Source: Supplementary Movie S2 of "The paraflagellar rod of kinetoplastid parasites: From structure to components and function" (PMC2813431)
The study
The authors review the paraflagellar rod (PFR), a lattice-like structure that runs alongside the axoneme in the flagellum of trypanosomes and their relatives: its protein components, its possible functions and its regulation. PFR2 is one of its two most abundant proteins.

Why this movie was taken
It shows live procyclic (insect-stage) Trypanosoma brucei of the cell line snl2, which carries inducible RNA interference against PFR2, 48 h after induction with 1 μg/ml doxycyclin. A companion movie, S1, shows the same line without induction. The cells are in a culture flask in SDM79 medium with 10% FBS and 7.5 mg/ml haemin. Single panel, greyscale transmitted light, with no fluorescent marker; many cells are out of focus and appear as pale or ringed blurs. The file has 500 frames of 286 by 288 pixels. Frame interval, magnification and scale are not given, and no clock or scale bar is visible in the frames checked.

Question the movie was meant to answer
How do the cells and their flagella move, if at all, after RNA interference against PFR2?

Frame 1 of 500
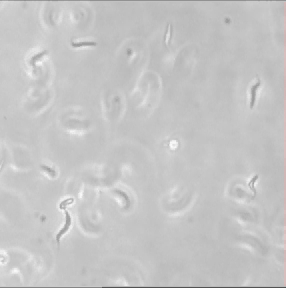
These are procyclic trypanosomes, each a slender cell stiffened by a microtubule corset beneath the membrane. In normal procyclics, the flagellum emerges from a pocket near the posterior end and runs attached along the body to a short free tip at the anterior end. Dyneins slide the axoneme's doublets against one another, and the bending waves, mostly running from tip to base, pull the cell forward with its flagellar tip leading. The PFR is tethered to the axoneme and is thought to shape those bends mechanically. Doxycyclin has driven RNAi against PFR2 for 48 h. In earlier work on snl2, flagella built without PFR2 had a severely reduced PFR but kept their axoneme, so the test is whether an intact motor without its rod can still propel a cell.

Most focused cells keep a slender form, some straight and others curved, so loss of PFR2 has not grossly collapsed their shape. One sinuous cell tapers to a fine thread, possibly a free flagellar tip, and touches a narrow loop at its other end that could be a folded flagellum or a second cell. Blurred, ringed neighbours lie at other depths. The PFR itself is not resolved, and a single frame cannot distinguish beating from paralysis.

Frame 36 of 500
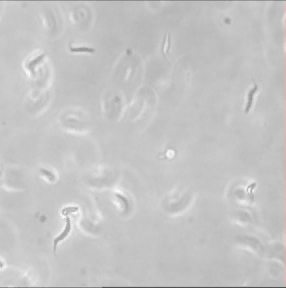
The cells are carried more than they swim: none of the focused trypanosomes makes clear headway along its own axis. The straight cell, the thin cell, the sinuous cell and even a rounded cell move roughly the same way whatever their orientation, while several blurred, ringed cells hold position. That pattern fits slow flow of the medium rather than propulsion or stage movement; the stationary cells probably lie at another depth or on the flask floor.

The motor is not wholly silent, however. The sinuous cell's fine tip hooks to one side and then straightens, and its body curvature shifts slightly. Dyneins in the axoneme are probably still generating bends, but without a normal PFR these bends seem too weak or poorly coordinated to become thrust. With no known frame interval, beat frequency cannot be judged.

The loop turns but travels with the sinuous cell, suggesting a physical link, perhaps incompletely separated daughters, though a folded flagellum remains possible.

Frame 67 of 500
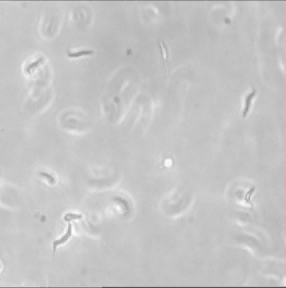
The flagellum of the sinuous cell is active but gains no ground. Its fine tip swings aside, disappears so that the end looks blunt, then reappears and straightens; it probably curled back or left the focal plane in between. The body meanwhile bends more sharply, so the looped end draws nearer the tip. Active bending by axonemal dyneins, turning the tip without sustained forward thrust, would explain this better than flow, which should not make a tip swing away and return. A faster beat superimposed on this motion cannot be ruled out.

Drift still accounts for most displacement. The straight and thin cells tilt slightly and move sideways or obliquely in the same general direction as the rounded cell, which moves furthest; flow may vary with depth. The straight cell also curves slightly, possibly a weak bend or just rotation in depth.

The loop stays at the end of the sinuous cell as both shift, strengthening the case for a physical link without revealing whether it is a sister cell.

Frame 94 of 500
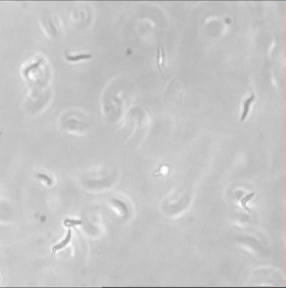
The sinuous cell's flagellar tip goes through its curl a second time, still without propelling the cell. The extended tip shortens, reappears as a thread swung to the other side, then folds back and stays curled, about 40 frames after it last did so, while the body keeps much the same curve. The repeat in the same order suggests a slow tip beat driven by axonemal dyneins, which without a normal PFR probably fails to become a productive wave along the attached flagellum. The tip changes smoothly between neighbouring frames, so a large, faster beat is unlikely here.

A fine filament also becomes visible beside the loop, angled away from the sinuous body. It could be a flagellum of a second cell, which would favour joined or entangled cells over one folded flagellum, though focus may simply have revealed it.

Elsewhere, a bent cell opens into a clear V, through active flexing or rotation. The focused cells, including the rounded one with its short projection, still drift together past blurred cells that hold position, so flow explains most displacement.

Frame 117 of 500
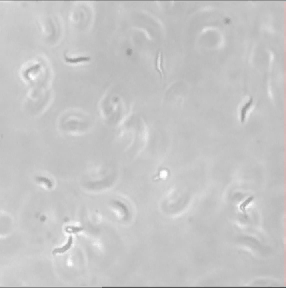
The paired trypanosomes are flexing in place, and no focused cell has started to swim. The sinuous cell's tip stays tightly curled at first, then the curl shrinks to a blunt or slightly hooked end and does not visibly re-extend. At the same time its body bends more sharply: the end beside the loop shifts markedly while the tip end hardly moves. Axonemal dyneins could be driving this bend, but uneven drag on a linked pair could also produce it. Either way, the bend brings no clear gain along the cell's axis.

Bending is not confined to the pair. In a slender cell on the opposite side of the field, a bend deepens while its apex moves from about a third of the way along, measured from the thinner end, to near mid-body. The thin cell folds slightly, and the V-shaped cell narrows again. Flexing or rotation could explain each.

The looped element looks increasingly like a second cell, a short body with a loop at one end, and it keeps its orientation as the pair shifts. The filament noted beside it is less certain evidence, because blurred neighbours are passing there at another depth. The focused cells, including the rounded one, keep drifting together past stationary blurred cells, consistent with flow.

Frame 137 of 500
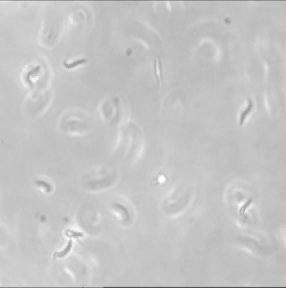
Two trypanosomes now bend near what are probably their flagellar ends, yet neither swims. The formerly straight cell folds up the end that carries its fine upturned tip; the fold sharpens within about six frames, then opens more slowly to a shallow angle. On the opposite side of the field, the slender cell becomes more S-shaped: its earlier bend, now beyond mid-body, weakens while a bend of opposite sign appears about a fifth of the way from its thinner end.

Opposite bends that follow each other inward from one end are what a wave from tip to base would produce. Normal T. brucei flagella beat in that direction (PMC4640498). Axonemal dyneins are therefore probably still starting bends at the tip, although a roll in depth could mimic part of this.

The paired cells relax some of their earlier bend. The sinuous cell becomes gradually straighter while its tip stays blunt or slightly hooked, through lower dynein activity, elastic recoil of the microtubule corset or changing drag, and its partner tilts a little while staying in contact. The thin cell shifts mostly along its own axis, slightly farther than the rounded cell, but an out-of-focus cell moves the same way by more, so depth-dependent flow remains likelier than propulsion.

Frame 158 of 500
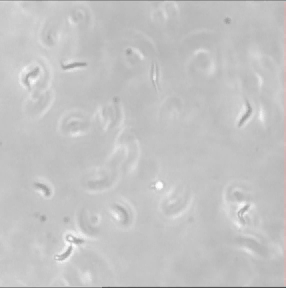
A bend is travelling slowly inward along one trypanosome without making it swim. In the S-shaped cell the lower curve flattens while the bend nearer the thinner end sharpens, and its apex moves from about a quarter to over a third of the cell's length from that end, leaving a chevron. Both ends shift a little with the drift, so this is more than transport. Axonemal dyneins are probably passing a bend from the flagellar tip end toward mid-body, though rotation in depth could give a similar outline.

Flexing also reverses: the formerly straight cell loses its shallow angle and straightens again, with a fine upturned tip remaining at one end. The V-shaped cell opens once more.

The sinuous cell keeps a gentle curve and a small hooked or looped tip, and its partner stays in contact as their junction shifts. The thin and rounded cells keep drifting the same general way past stationary blurred cells, so flow, not thrust, still explains most displacement.

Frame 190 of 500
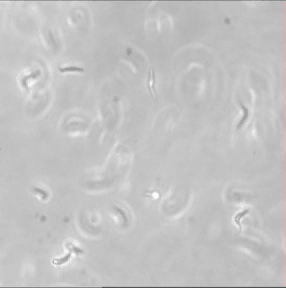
The trypanosomes keep bending but convert none of it into swimming. In the chevron-shaped cell the bend is not frozen: the body first relaxes into a smooth curve, then kinks again, and by the end the thinner arm leans further over while the apex lies just short of mid-body. The slow, dynein-driven bend that began near the probable flagellar end has therefore moved further inward. The shift is small, though, and rotation in depth could mimic it.

The V-shaped cell opens further and shows a fine thread on one arm, perhaps its flagellar tip. The straight cell loses its upturned tip from view and becomes slightly arched. The sinuous cell swings while its tip stays looped, and its partner's loop fades, probably out of focus, with the two still touching.

The rounded cell again drifts furthest, its projection now clearer, and the others follow the same general course past stationary blurred cells, so flow still explains most displacement.

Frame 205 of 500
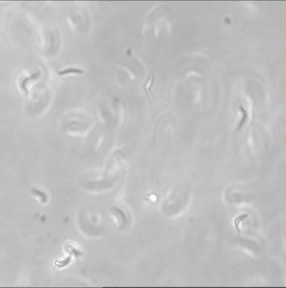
The trypanosomes keep generating bends, and the thin cell now flexes most. It had folded slightly before and straightened; now it folds again at mid-body into a shallow kink, with its two arms turning to opposite sides of the bend while the cell drifts only a little. Weak dynein-driven bending of the attached flagellum could flex the body this way without producing thrust, although a roll in depth could also expose a bend that was already there.

The chevron-shaped cell stays kinked, but its apex no longer advances and sits a little short of mid-body. The bend that had been moving inward has probably stalled before completing a wave. The straight cell arches further as one end dips, and the V-shaped cell softens into a rounder hook. The sinuous cell bows more and its tip loop loosens towards a hook, still touching its partner.

The rounded and thin cells shift the same way past stationary blurred cells by similar small amounts, so drift still explains their displacement.

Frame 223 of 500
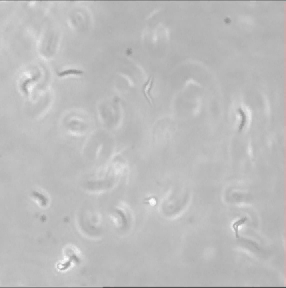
The trypanosomes keep remodelling bends where they lie, with no sign of swimming. The thin cell's fold deepens into a clear chevron while both arms stay extended. It continues the bend seen earlier, which modestly favours active flexing over a brief roll, though slow rotation remains possible. The chevron-shaped cell goes the other way: its kink spreads into a smooth, shallower crescent whose deepest point stays a little short of mid-body. Its bend is losing strength in place rather than travelling on as a wave. Dyneins are probably still bending the axoneme, with too little coordination or stiffness, without a normal PFR, to carry a bend along the whole cell.

The V-shaped cell sharpens again from its rounder hook, and the sinuous cell's tip closes back into a tight loop, so these deformations are reversible. A cell at another depth also changes from an arc to a peaked outline, although defocus makes its true shape uncertain.

The thin, rounded, V-shaped and crescent cells shift together past stationary blurred cells, consistent with flow.

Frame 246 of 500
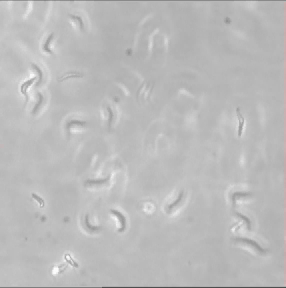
Many more trypanosomes can now be judged, and none of them swims. Cells that were ringed blurs sharpen together into crescents, chevrons, hooks and S-shapes, mostly holding place and outline, so bent, non-progressing bodies are common beyond the few cells followed so far. Meanwhile the straight, thin, rounded and V-shaped cells blur, and the thin cell's apparent splitting into parallel lines is only defocus.

This collective change probably reflects refocusing, since the tracked cells had stayed sharp until now. Non-swimming cells sinking together could also contribute.

The crescent cell keeps its bend near mid-body, then extends until it looks nearly straight. Its bend seems to relax where it stalled instead of passing on toward the other end, though loss of focus makes the last step uncertain. The looped partner now resolves as a slender body touching the sinuous cell, strengthening the two-cell reading.

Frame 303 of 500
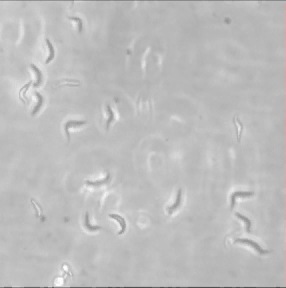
One settled trypanosome reverses its bend, and the new bend moves inward from one end. Its chevron weakens while a bend of opposite sign appears about a quarter of the way from the end that carries a fine thread, probably the flagellar tip. The cell is briefly S-shaped, then bows to the opposite side as the new bend moves toward mid-body over some 30 frames. This is the order expected of a normal tip-to-base beat, so axonemal dyneins are probably propagating a bend, only slowly.

A faster motion rides on top. As the reversal completes, the thread-bearing end repeatedly hooks and straightens, about every four to five frames, while a settled neighbour in the same frames stays steady. Rapid beating has therefore not been abolished in this cell, but it stays near the end and gives no convincing thrust: the cell shifts only a fraction of its length, in the drift direction.

Most other sharply focused cells keep their crescents and hooks and stay put, probably on the flask floor, while thin, V-shaped, rounded and paired cells at another depth drift past the same way, as slow flow would produce. Another settled cell deepens its curve into a kink without travelling.

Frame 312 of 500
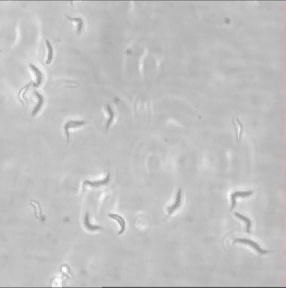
The cell that has just reversed its curvature is still the most active, flicking its thread-bearing end without travelling. Over this short interval the end straightens, hooks again and straightens once more, while the bend reaches mid-body and the rest of the cell holds position. Axonemal dyneins are probably driving these rapid flicks, but without a normal PFR they stay near one end and do not build a wave large enough to propel the cell.

Another settled cell turns down one end into a small hook, while the rest of its body barely moves; a slight tilt out of focus could also reveal such a hook.

The other settled chevrons and hooks keep their shapes, so activity is uneven between cells. This could reflect different degrees of PFR2 depletion, or bends too small to see here. The blurred cells and the rounded one creep in the earlier drift direction past their settled neighbours, which again fits flow rather than thrust.

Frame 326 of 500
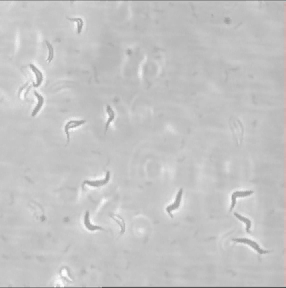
The flagellar tip of one settled trypanosome folds up and comes out on the other side, with no gain in ground. A fine thread at the cell's lower end shortens as a tiny loop forms there; within about ten frames the loop opens into a short hook pointing the opposite way, and the bend in the adjoining body sharpens. The sinuous cell's tip earlier went through the same order of extension, curl and re-emergence, so this is probably a stereotyped tip beat driven by axonemal dyneins rather than recoil or a chance of focus. Without a normal PFR it does not become a wave that propels the cell.

Most other settled chevrons and hooks hold their angles and positions, so activity stays uneven. The focus is shifting again: many faint specks appear across the field, probably the flask floor or debris on it, which supports the reading that the sharp cells lie on or near it. A crescent-shaped cell and a slender one fade to pale outlines, so they probably lie higher; their apparent hollowing is defocus. The rounded cell shifts only slightly, consistent with slow flow.

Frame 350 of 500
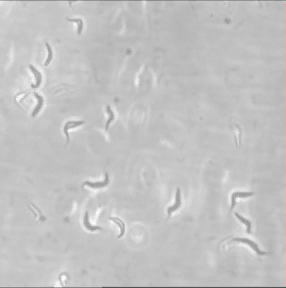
The same settled trypanosome completes its tip swing without travelling. The hook at its lower end extends into a fine thread, which swings back across to the side it had left; the bend nearer mid-body meanwhile deepens until the upper arm stands at a clear angle. Most of this happens in the first dozen or so frames, and the cell then nearly holds its new shape. Together with the preceding curl this amounts to about one full tip cycle. Opposed bends changing at two places along one cell are hard to get from flow alone, so axonemal dyneins are probably still acting on different stretches of the attached flagellum, but a lone cycle that is not repeated gives no thrust. Partial rolling remains possible.

The other settled chevrons and hooks barely change. The crescent and two slender cells that had faded sharpen again as the floor specks dim, so the focus has probably moved back up, supporting the view that these cells lie slightly higher. The blurred and rounded cells continue their slow drift, consistent with flow.

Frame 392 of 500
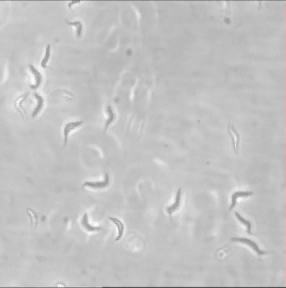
The settled trypanosomes still bend locally without travelling. The clearest case is the crescent that reversed its curvature earlier. It gradually straightens as the bend at mid-body fades, and late on a slight hook of opposite sign forms at its thread-bearing end while the other end moves much less. Axonemal dyneins are probably starting a new bend at the flagellar tip, though elastic recoil of the microtubule corset or a partial roll could explain the straightening. Another cell keeps its body almost in place while a fine thread at its blunt end changes angle; this is probably a flagellar tip moving without a bend that propels the cell. Most neighbouring chevrons and hooks barely change.

Several pale cells resolve into slender or bent bodies while the settled cells stay fairly sharp. A small focus change could explain this, but so could sinking of cells that cannot swim; in other work, PFR2 RNAi stopped motility and cells sedimented faster (PMC549545). One pale cell also lengthens from a hook into a slender spindle late on, through unbending or rotation. The rounded cell and other unsettled cells move the same general way, still consistent with flow.

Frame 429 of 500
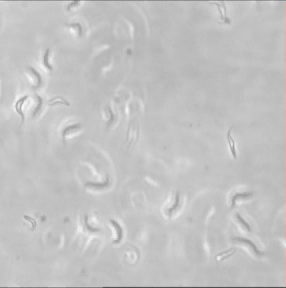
The settled trypanosome that reversed its curvature earlier now reverses it again, and once more the bend travels inward from the flagellar tip end. In this cell, above the chain of crescents, the hook at the thread-bearing end deepens and its apex moves from about an eighth of the cell's length to near mid-body over some 25 frames, leaving a distinct arc that then only softens. The direction matches a normal tip-to-base beat, so axonemal dyneins are probably propagating the bend, but too slowly and singly to give thrust without a normal PFR; a partial roll is less likely to move the apex so steadily. The cell is hardly displaced, and the other settled chevrons and hooks hardly change.

The settled cells now soften together as several pale neighbours sharpen into slender and bent bodies. Sinking cannot explain that softening, so the focus has probably moved upward, which weakens the sinking I suggested in the last note. Some of these higher cells lie where drift would have carried the straight, V-shaped and thin cells seen earlier, so they are probably the same cells, still bent and still not swimming. They and the rounded cell shift the same general way, and another enters from the edge, consistent with flow.

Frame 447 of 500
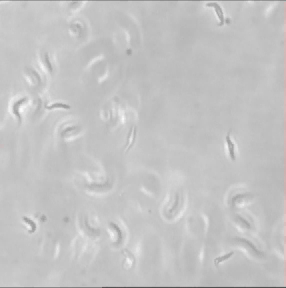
The trypanosomes still make no headway of their own, and their drift now shows layering by depth. Settled crescents and hooks stay put as they blur, the slender and arched cells just above them shift slightly, and paler blurred cells go further the same way. Flow slowed by drag at the flask floor would give this gradient; self-propelled cells would be expected to follow their own axes instead.

Weak shape change continues in the higher cells. The arched cell beside the settled pair, probably the formerly straight one, gradually flattens until nearly straight, leaving a small downturn at one end, and moves only a little with the drift. Axonemal dyneins may be relaxing or shifting a bend, but elastic recoil or a partial roll would look similar. The slender cell below the settled crescents, probably the V-shaped one, shows a fine flagellar thread standing at a steep angle to its body. The cell that swung into an arc last time looks straighter again, though defocus makes this uncertain.

The left member of that pair sharpens with the higher cells and edges away from its neighbour, so the two are probably at different depths rather than joined.

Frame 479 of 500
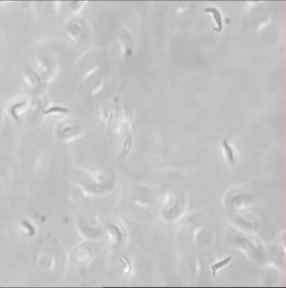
The clearest motor activity is again confined to a flagellar tip. In the slender cell below the settled crescents, the fine thread already stands at a steep angle to a straight body; it sweeps sideways into a hook, straightens, hooks more weakly and straightens again, the two hooks about 15 frames apart. Axonemal dyneins are probably beating the tip, since recoil or a single roll would not repeat. No bend visibly travels back along the attached flagellum, and the cell makes no headway along its own axis.

The hooked cell on the far side of the clear area also sharpens its elbow and shows a small hook at its opposite end. The arched cell that had nearly straightened becomes a smooth arc again, so that unbending was temporary. The rounded cell meanwhile resolves into a slender body with a bright end, so it was probably a trypanosome seen nearly end-on.

These higher cells keep shifting the same general way, with many paler cells moving further and the settled crescents fading almost in place. Layered flow therefore still accounts for the displacement.

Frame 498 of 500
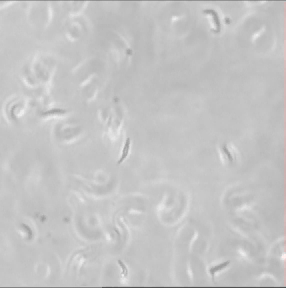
The trypanosomes end the movie without recovering propulsion, and little new bending appears. In the straight slender cell below the settled crescents, the tip first straightens from its last weak hook and then keeps its steep angle to the body. It neither curls back nor visibly passes a bend along the attached flagellum, so its tip beating has probably paused. The arched cell flattens again while drifting slightly, through weak axonemal bending, elastic recoil or a partial roll.

A pale, hollow-looking cell at mid-field, probably the thin cell seen earlier, resolves into a slender spindle as the hooked cell softens, so focus has probably risen further; its filling-in is not a shape change. It too shifts sideways with its neighbours, not along its own axis, consistent with flow.

Across the movie, these PFR2-depleted cells bend but do not visibly swim. Some bends travel inward from the tip end, yet slowly and usually only to mid-body, and faster flicks stay near one end. That fits an axoneme that can still generate force and start bends but, probably for want of a normal PFR, cannot turn them into thrust. Small or very fast beats could have been missed.

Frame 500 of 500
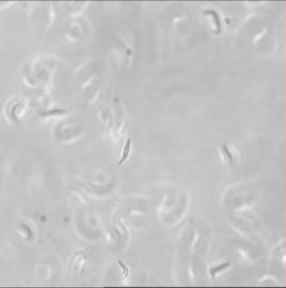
The trypanosomes do not visibly change shape over these last frames, and none makes headway. The straight slender cell below the settled crescents keeps its flagellar tip at the same steep angle, and the arched, hooked and spindle-shaped cells hold their outlines. Paler, out-of-focus cells shift slightly the same way while the sharper ones barely move, as layered flow would produce.

The stillness is informative because these frames are consecutive. In other work, normal procyclic flagella beat many times per second, so a large, fast beat in that tip should blur it or show it at different angles, unless the beat happened to match the frame rate. This modestly weakens my caution about missed beats for this cell, though small-amplitude beating remains possible. Its axoneme is probably quiescent or holding a bend for now, in line with the intermittent, non-propulsive bending seen throughout after PFR2 RNAi.

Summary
A procyclic trypanosome swims when dyneins bend the axoneme of its attached flagellum in waves, with the PFR thought to set bend mechanics. In earlier work, PFR2 RNAi in snl2 severely reduced the PFR but spared the axoneme. Here, no frame interval is given, so times are frame numbers.

From frames 1 to 137 the focused cells drifted the same general way past stationary blurred ones, which indicates flow rather than stage drift. The sinuous cell's tip swung and curled twice, about 40 frames apart, then stayed mostly curled. In the S-shaped cell a bend appeared near the thinner end at about frame 130, moved to just short of mid-body by 190, stalled and faded. By frame 246, probably through refocusing, many settled, bent cells came into view. One reversed its curvature twice (262–312 and 389–429), each time by a bend moving inward from its thread-bearing end; that end also flicked every four to five frames (about 281–307). Another settled cell's tip made one curl-and-swing cycle (315–341). A slender cell's tip thread hooked twice (461–480), then held still to frame 500.

Force generation and bend initiation probably persist, but bends are slow, local or incomplete and give no clear thrust.

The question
After PFR2 RNAi, cells and flagella still move, but no tracked cell visibly swims. Movement is mostly slow, intermittent flexing of the body or flagellar tip, with brief faster flicking in one cell. Every clear displacement follows one shared direction.

The companion movie of uninduced cells supports this reading. There, cells cross the field in many directions and reshape much faster: the image pattern changes about as much in one frame as it does here in five to ten, if both movies share a frame interval. In other work, PFR2 silencing stopped swimming and a Trypanosoma cruzi PFR2 gene restored it (PMC549545), so the defect is probably due to PFR2 loss.

The movie answers clearly that directed swimming is absent, but only partly how flagella beat. The unknown interval, low resolution, focus changes and possible rolling prevent measurement of beat frequency. The direction of bend travel could be read in only two cells, and it ran inward from the probable tip.

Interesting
First, bends begin at the probable flagellar tip and travel inward, but stop near mid-body (frames 130–190, 274–312, 389–429). The PFR may be needed to carry a bend along the attached flagellum, or to supply the stiffness that makes it effective. I am fairly sure of the inward travel, but unsure of the cause. High-speed imaging of tethered cells, with and without induction, could trace bend propagation.

Second, some activity stays at the tip (frames 36–94, 281–307, 315–341, 461–480). In trypanosomes depleted of the dynein subunit IC138, cells without body movement usually also kept some beating, at the tip or along detached flagellum (PMC4640498), so the tip may be the last part to fall silent when beating fails. The motion is clear, the explanation speculative. Many neighbours meanwhile keep similar chevrons or crescents; ATP depletion would test whether those curves need motor activity, and later PFR2 staining of the same cells would test whether depletion varies.

Third, the sinuous cell and its partner stay in contact as they drift (frames 1 to at least 246). Weak motility might delay daughter separation, but entanglement or chance attachment is possible. Confidence is low. Time-lapse through division, with DNA and flagellar labels and an uninduced control, would test this.

